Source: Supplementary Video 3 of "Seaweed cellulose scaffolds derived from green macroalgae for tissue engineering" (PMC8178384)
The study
The authors strip the cells from two green seaweeds, the porous Ulva sp. and the fibrous Cladophora sp., seed the remaining cellulose with mouse NIH3T3 fibroblasts and follow the cells in culture for weeks.

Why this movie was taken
It is the live view of cells on the Cladophora sp. scaffold, about six weeks after seeding (day 42 in the movie caption, day 40 in the main text). Green is actin-GFP stably expressed by the fibroblasts (488 nm); grey-white is the cellulose scaffold, detected by reflected light (633 nm). Single panel, confocal time-lapse with a 20x objective, shown as a rendered view with a grid; both channels are shown. Scale bar 80 µm. There are 35 frames; the printed clock runs from 0:00:00 to 0:00:34, which may only be a frame count, as the true interval is not stated. The colour bar at lower right belongs to the clock display.

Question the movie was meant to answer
What do the live fibroblasts do over time in and around the scaffold, and how do their shape and position relate to it?

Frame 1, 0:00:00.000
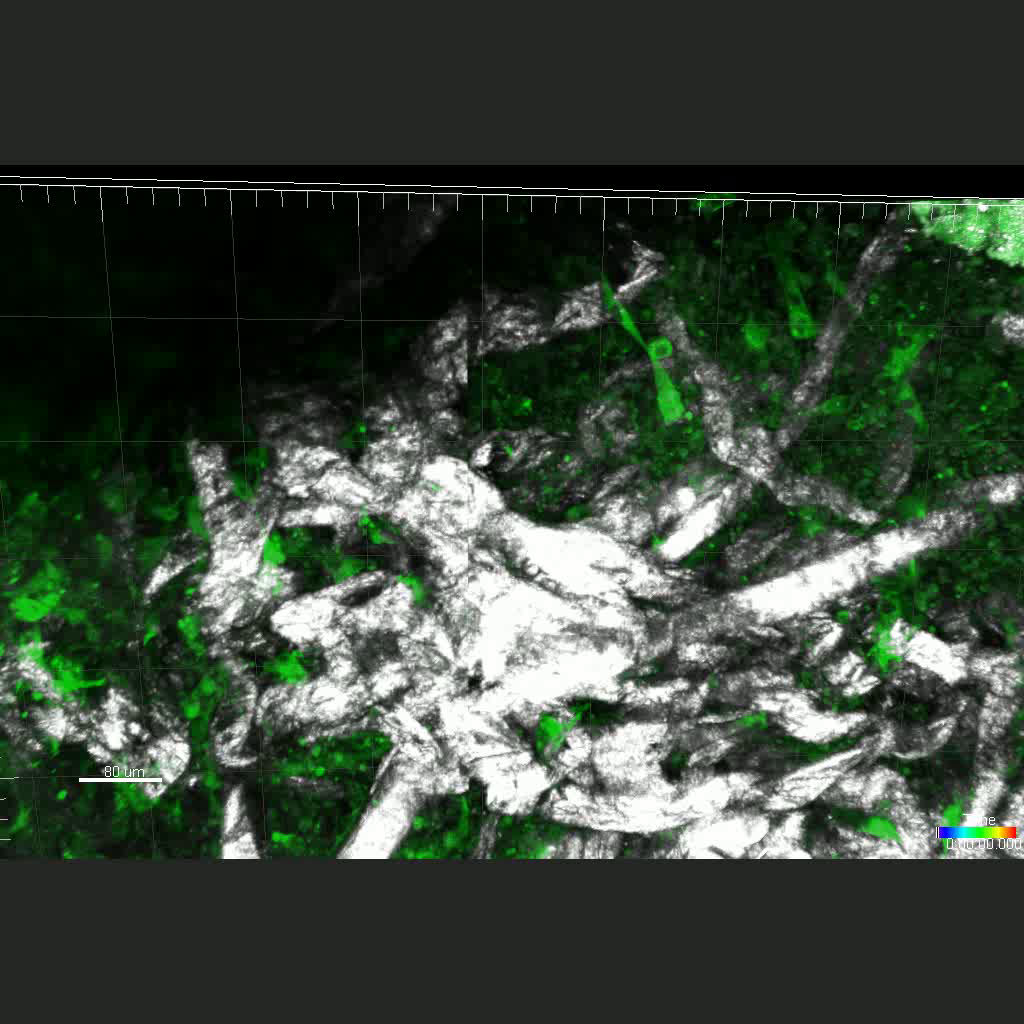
The system is a population of mouse fibroblasts living on the empty cell walls of a filamentous alga. Cladophora filaments, stripped of their own cells, leave cellulose tubes a few tens of micrometres wide, here collapsed and tangled into a dense mat with looser single filaments around it. Mammalian cells can't digest cellulose, and it offers integrins no specific ligand, so fibroblasts probably grip serum proteins adsorbed to it or matrix they secrete; in decellularized apple cellulose, NIH3T3 cells adhere and cultures stay viable for up to 12 weeks [PMC4026483]. From such adhesions, actin normally pushes out protrusions while actomyosin pulls on the support, and fibres can guide cell elongation. The movie tests whether cells settled for about six weeks still remodel and move, and whether the scaffold directs them.

Actin-GFP shows fibroblasts still present throughout the mat, in varied states. Compact or irregular cells lodge in pockets between filaments and against their walls. In a more open gap, one or two end-to-end cells form a narrow spindle roughly 150 µm long, with one end near a filament, suggesting tension between anchorage points. A round body about 20 µm across, with a bright actin rim and a dimmer centre, bulges from its side. It could be a nucleus that excludes actin-GFP, but its bright rim fits a vacuole, bleb or rounded process at least as well. The fine puncta between filaments could be small protrusions, out-of-focus cells or debris from dead ones. Saturated cellulose signal hides cells in this view: the actin-only view of the same recording shows fibroblasts within the bright mat too. A single frame can't show who is moving.

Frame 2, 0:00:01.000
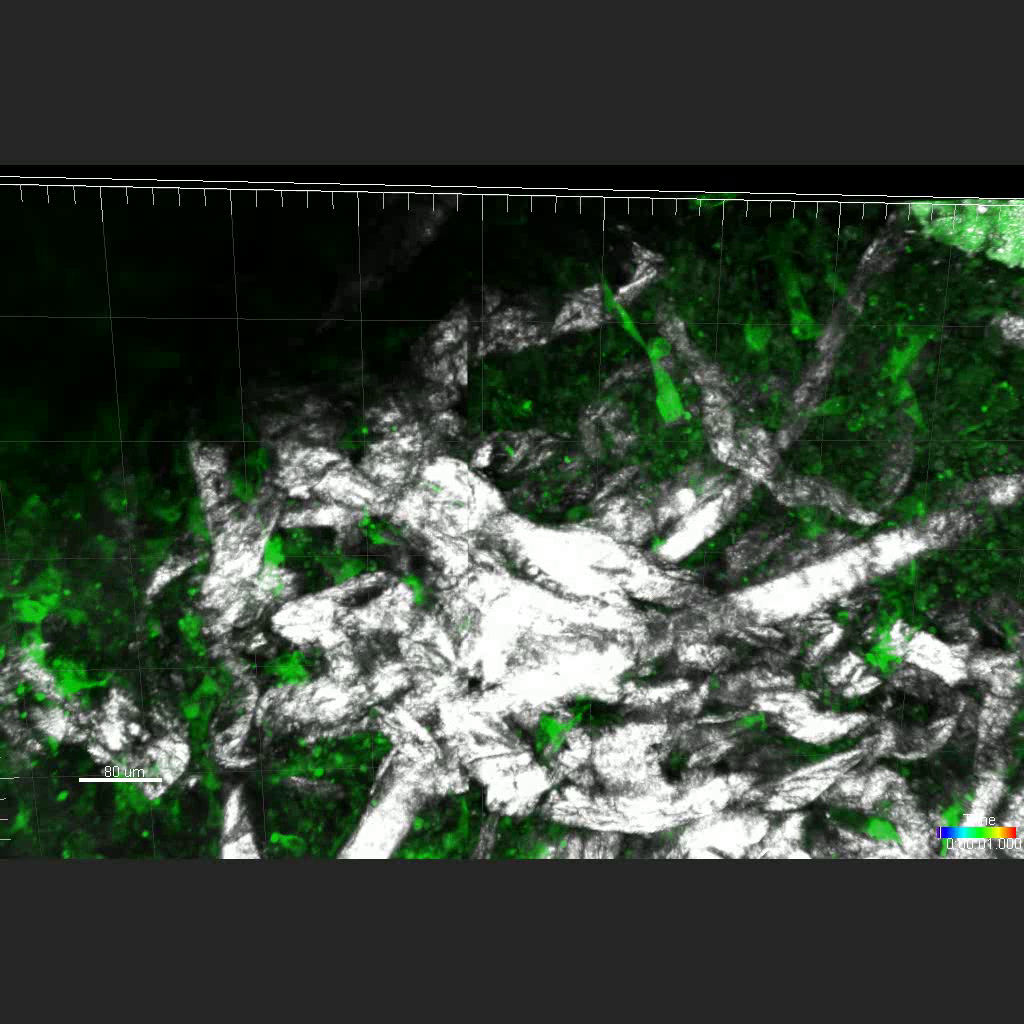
The fibroblasts hold their positions over this first step, with only local changes in shape. The spindle keeps its length and both of its ends, so its grip is probably stable, with actomyosin tension balanced by adhesions. The cell wedged in a mat pocket also stays put, but its body looks slightly more angular while its arm still reaches the neighbouring filament. This could be minor cortical remodelling, but one interval can't separate that from flicker. The cellulose network hasn't shifted, so there is no sign yet of cells pulling filaments along.

The rimmed body on the spindle partly fills with actin signal, although its outline is still traceable, and a similar ring at the end of the elongated cell nearby tightens. Small blebs, folds or vacuoles could change this way, but two rings changing together could equally reflect a small change in focal depth. No cell has clearly migrated, and without a known interval this gives no speed.

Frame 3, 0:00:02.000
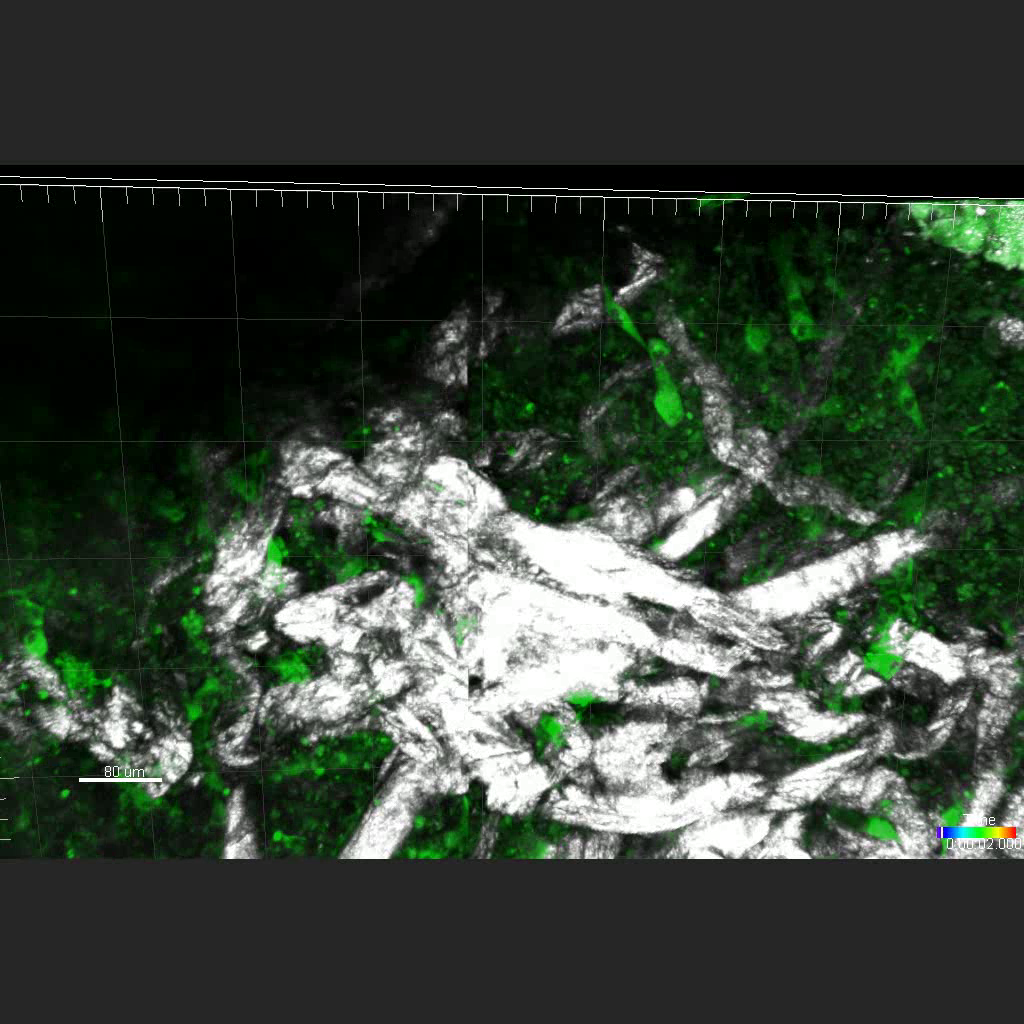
The fibroblasts keep their places in the scaffold, but the imaged depth has probably changed, and this is a large step. Several loose filaments and the outer end of a thick one lose much of their reflection without moving sideways, while another strand emerges from the mat. The mat may have settled or the focus drifted; cells pulling on it would more likely drag filaments sideways.

That limits what the cell shapes can tell us. In the mat pocket, the branched cell now appears as a compact body, and a separate actin patch appears flat against the neighbouring filament. The actin-only view of the same recording shows that this patch is the exposed edge of a second, larger fibroblast with its own actin-poor centre, mostly hidden behind the filament. It was barely in view before, so the depth change probably revealed it; it is not the remnant of a retracted arm. Other hidden cells in the mat appear in the same step.

The spindle keeps its length and both ends, so its anchorage seems to hold, though its blunt broad end now looks rounder. Its rimmed body has become a bright cap over a dark hollow, and its neighbour's ring persists. A nucleus is a less natural reading of such a cap than a fold, vacuole or bleb.

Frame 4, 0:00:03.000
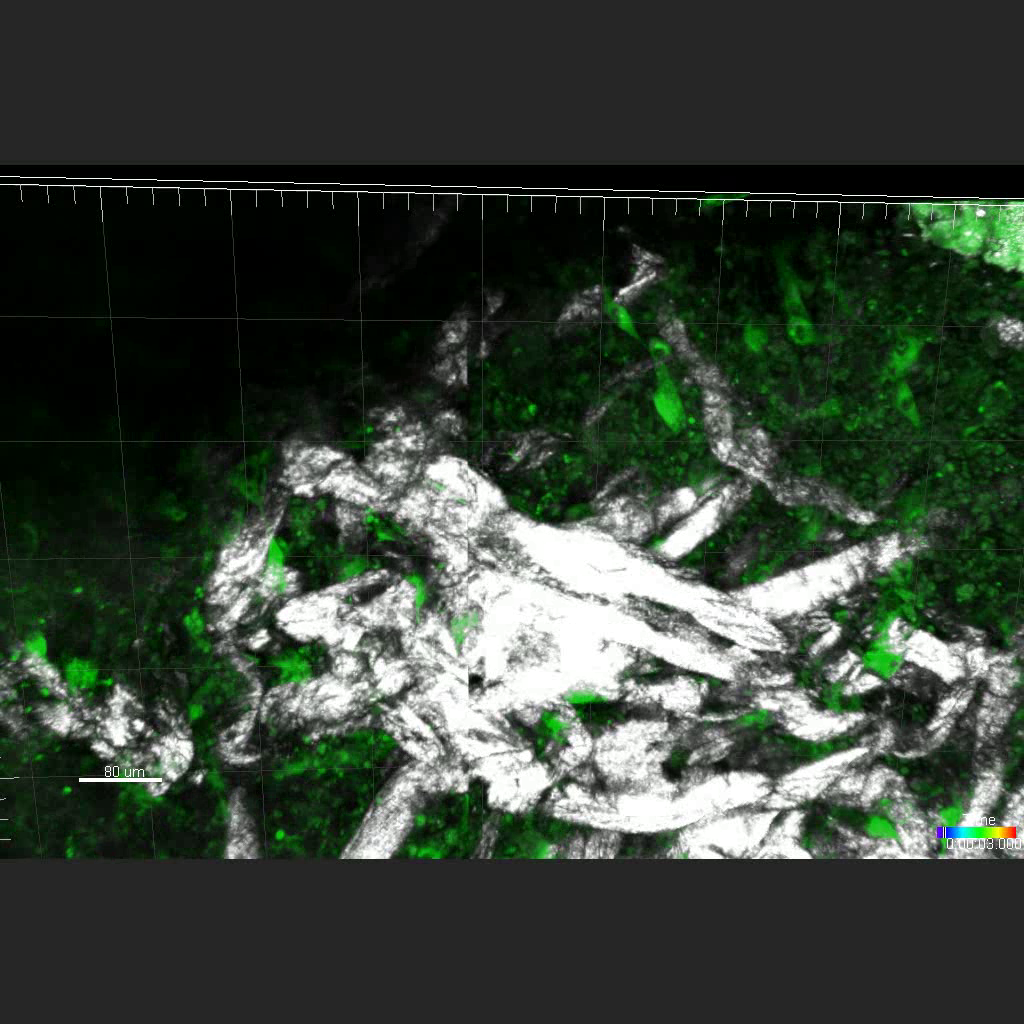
The fibroblasts still hold their sites, but the scaffold image keeps changing the same way: the thick filament's outer end and several loose strands fade further without moving sideways. That continued trend favours slow settling or focal drift over cells hauling on cellulose.

Against that background, the spindle's broad end looks slimmer and more tapered, and its thin tip is harder to trace beside a dimming filament. Actomyosin tension could be drawing the cell body out, but a shallower or deeper cut through it would do the same. The cap of actin over a dark hollow beside the spindle persists, still more like a fold or vacuole than a nucleus.

On the outlying scaffold fragment beside the mat, two fibroblasts look more compact, and actin signal that extended above one of them is lost. Nearby strands fade at the same step, so this is more likely a change of depth than withdrawn protrusions. In the mat pocket, the compact cell and the larger one behind the neighbouring filament both stay in place, as does the angular cell lodged against a filament end, so these cells appear stably held.

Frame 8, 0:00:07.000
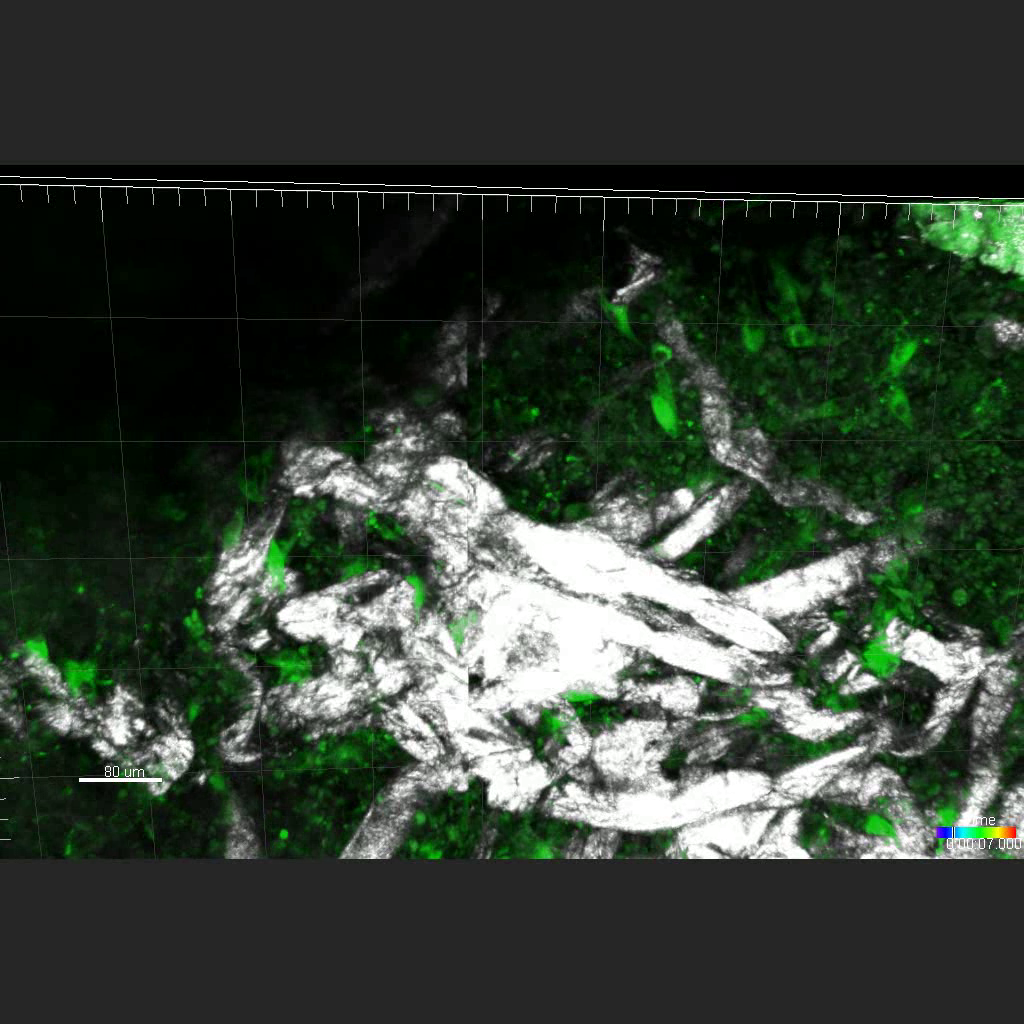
The fibroblasts remain at their sites while some reshape. The loose strands and the thick filament's outer end lose only a little more reflection and then level off, so the optical section has almost stopped shifting and changes in cell shape become easier to trust. There is no sign of cells dragging cellulose.

In the open gap, the actin link between the spindle's upper part and the capped part below has become hard to trace. The upper part draws out two horns where it meets the filament tip, while the lower body is slimmer. What I treated as one tensioned spindle now looks more like two neighbouring cells, although a thin bridge could have left the focal plane. The flare suggests spreading at an adhesion.

Farther from the mat, the upper cell of a touching pair changes from a ragged patch to a compact elongated body, while its lower neighbour shows a clearer actin-poor centre. The shaft of the nearby long cell fades. These could reflect individual remodelling or cells lying at different depths. On the outlying fragment, one cell comes to show a round actin-poor area, probably its nucleus. Cells wedged against the mat mostly keep their contacts, and none has clearly migrated.

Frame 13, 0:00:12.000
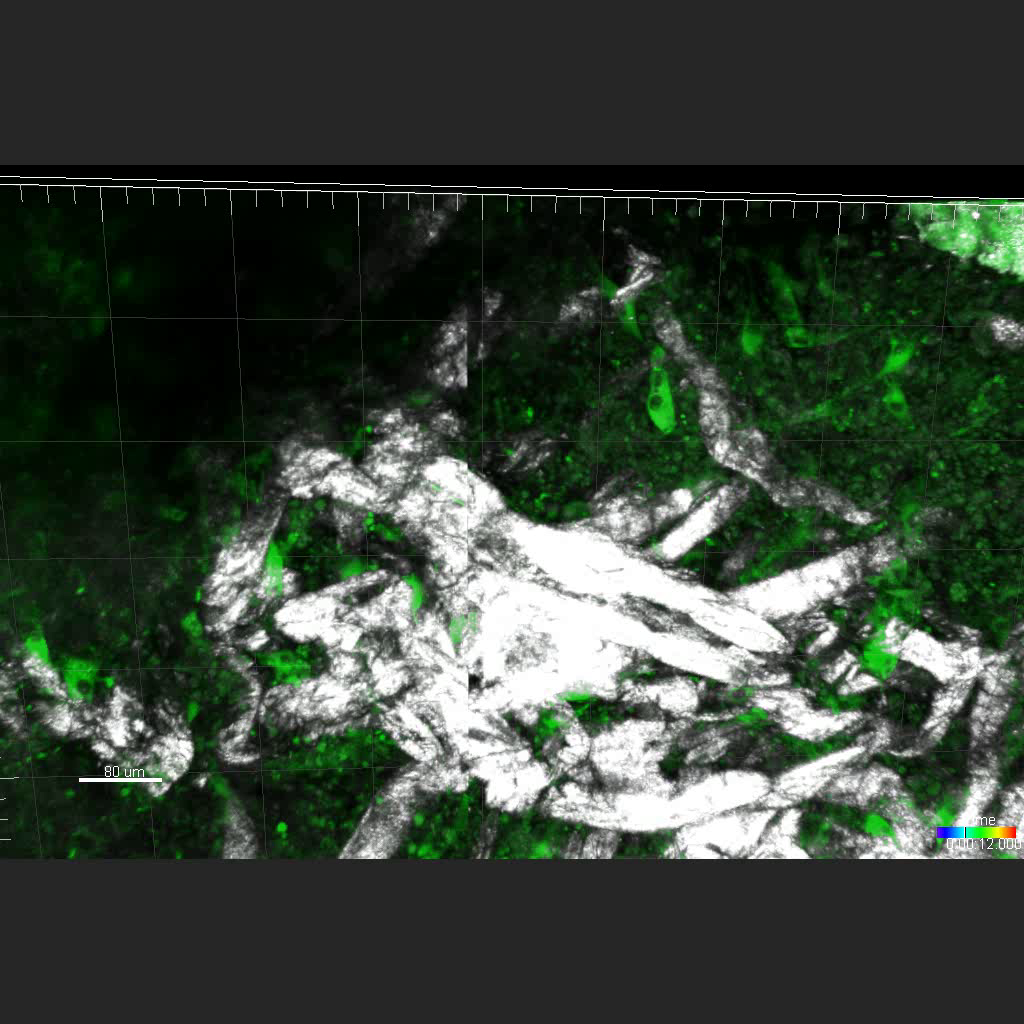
The fibroblast at the top of a touching pair, farther from the mat, sends out a long process. It begins as a short stub and by the end of the interval runs about 60 µm toward the elongated cell beside it. Cellulose changes little meanwhile, regaining only a trace of reflection in place, so actin-driven extension is more likely than an arm simply entering focus, though a small depth shift probably contributes. Its actin-rich cell body stays where it was, so this is reaching without migration.

In the open gap, the lower cell, solid until late in the interval, shows rounded actin-poor areas. At roughly 10 µm, the one in its broad body could be the nucleus; the other may be a vacuole or fold. The cap at its narrow end has largely filled in to a small knob. Beside the filament tip, the upper cell appears on both sides of the strand; in the actin-only view it is one continuous spindle crossing it, with an oval actin-poor area that is probably its nucleus. The strand masks its middle, so it need not be wrapped around the cellulose. Cells in the mat pockets keep their contacts.

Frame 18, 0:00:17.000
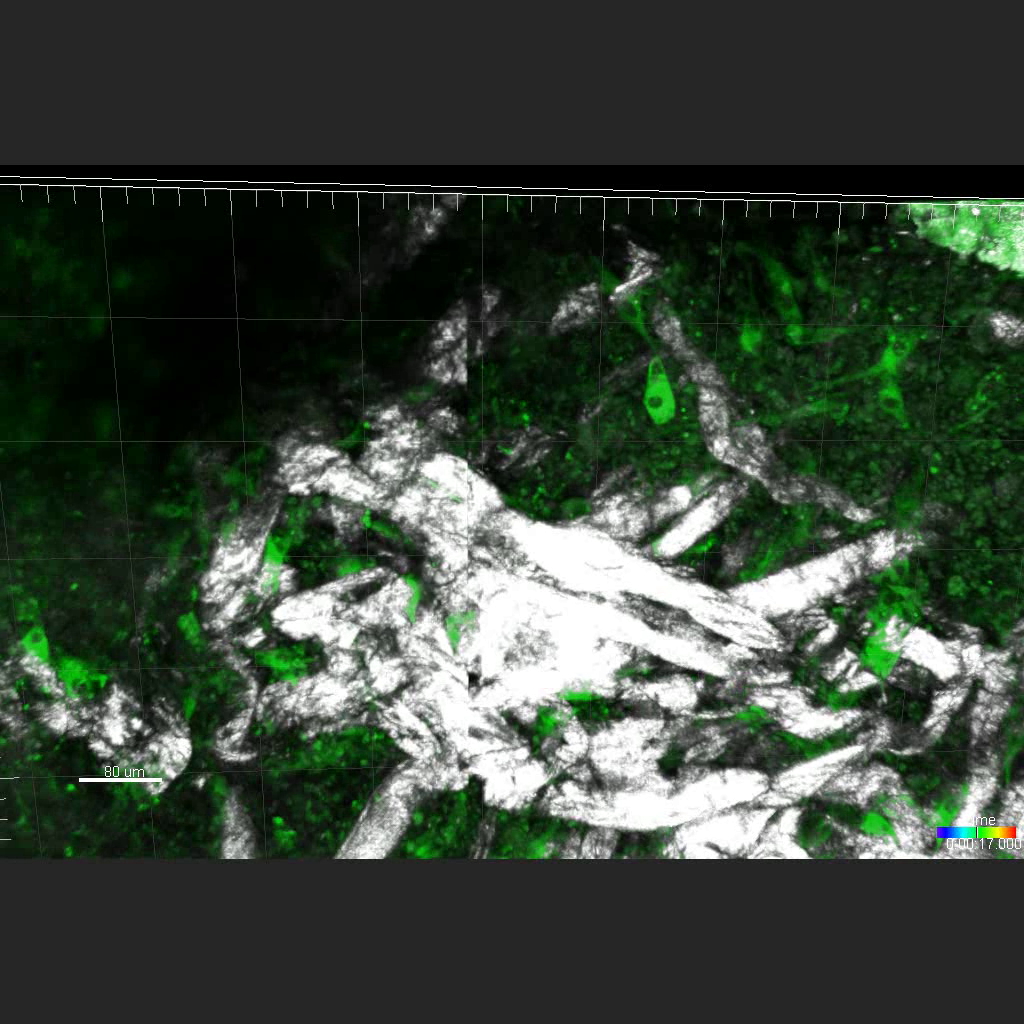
The fibroblast in the open gap has become shorter and broader, a compact teardrop. It spans roughly 65 µm instead of about 85, after its knobbed narrow tip merged into the body and its broad end drew back by about 10 µm. A cell whose end adhesions weaken would round up this way under its own actomyosin tension. Most of the shortening is complete while the cellulose is still steady, before a small step in reflection late in the interval, so it is probably real remodelling. The round actin-poor area in its broad body persists throughout, strengthening its reading as the nucleus. The narrow end now encloses a larger clear pocket with a thin actin rim, perhaps a vacuole or a gap between two processes.

Near the filament tip, the neighbouring cell briefly puts out a short, frilled side protrusion late in the interval, beside the oval area that is probably its nucleus; together they look like a fork. Farther from the mat, the long process of the upper cell in the touching pair swings into a straighter, slightly longer course, about 75 µm, and begins to fork at its tip. Such searching by a process is expected of a fibroblast probing for anchorage or contact. Cells in the mat pockets remain anchored; none has clearly migrated.

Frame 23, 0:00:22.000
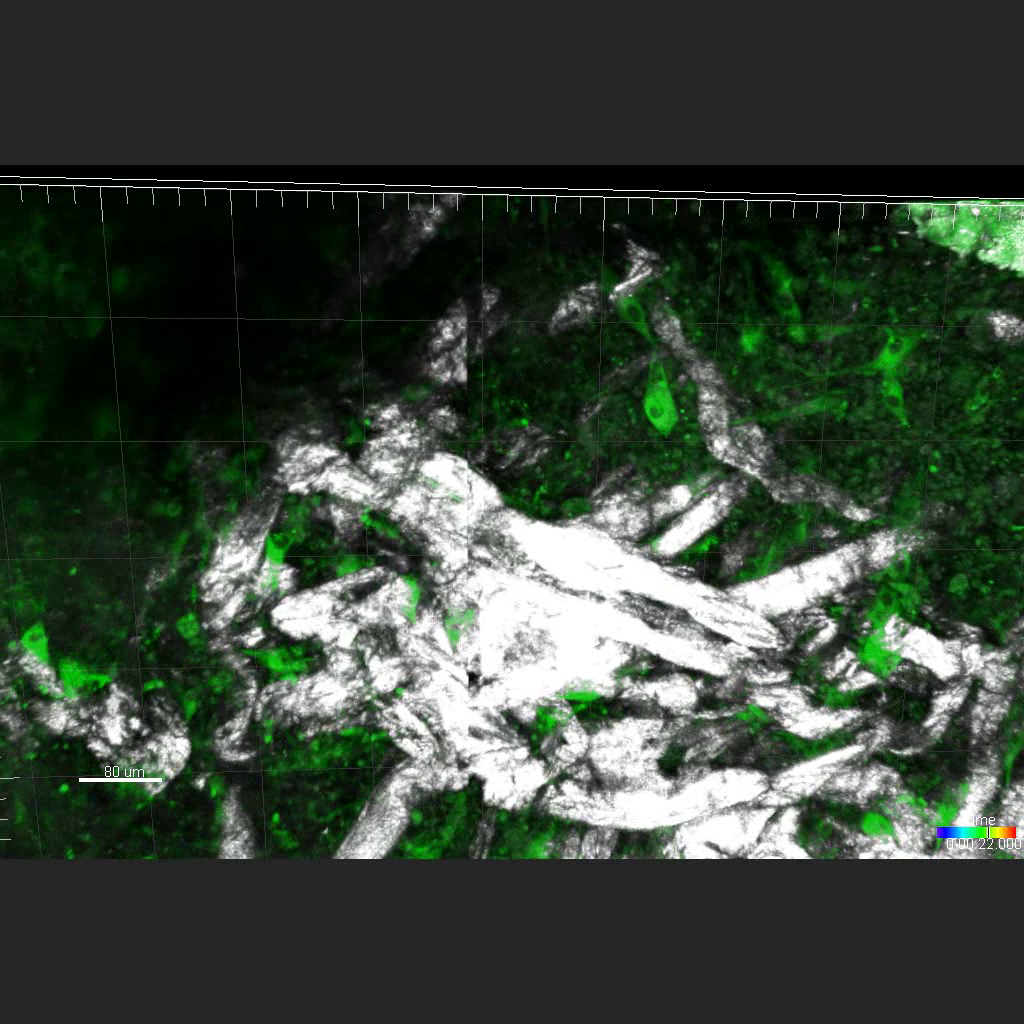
The fibroblast in the open gap lengthens again, from about 65 to roughly 80 µm. Its broad end extends toward the mat, its rounded area sits about 10 µm further that way, and its narrow end tapers to a fine tip. Loose strands now change little in reflection and the mat shifts by less than 1 µm, so remodelling, with actin pushing the broad end out and the nucleus following, is the better explanation. The shortening I linked to weakening adhesions was therefore reversible, not the start of lasting rounding-up. The large clear pocket has mostly closed, arguing against a stable vacuole and favouring a gap between processes or a fold. The supposed nucleus now shows some signal at its centre, perhaps from actin above or below it.

Near the filament tip, the neighbour's looped look comes from an oval actin-poor area, probably its nucleus, in a spindle with a tapering tail. Farther from the mat, the process of the touching pair's upper cell splits at its tip into fine branches, and the one pointing toward a compact cell across the gap lengthens until the whole reaches roughly 115 µm. Between the outlying fragment and the mat, a small actin-rich body appears and changes orientation, possibly debris or a loosely attached cell. Cells lodged in the mat remain in place.

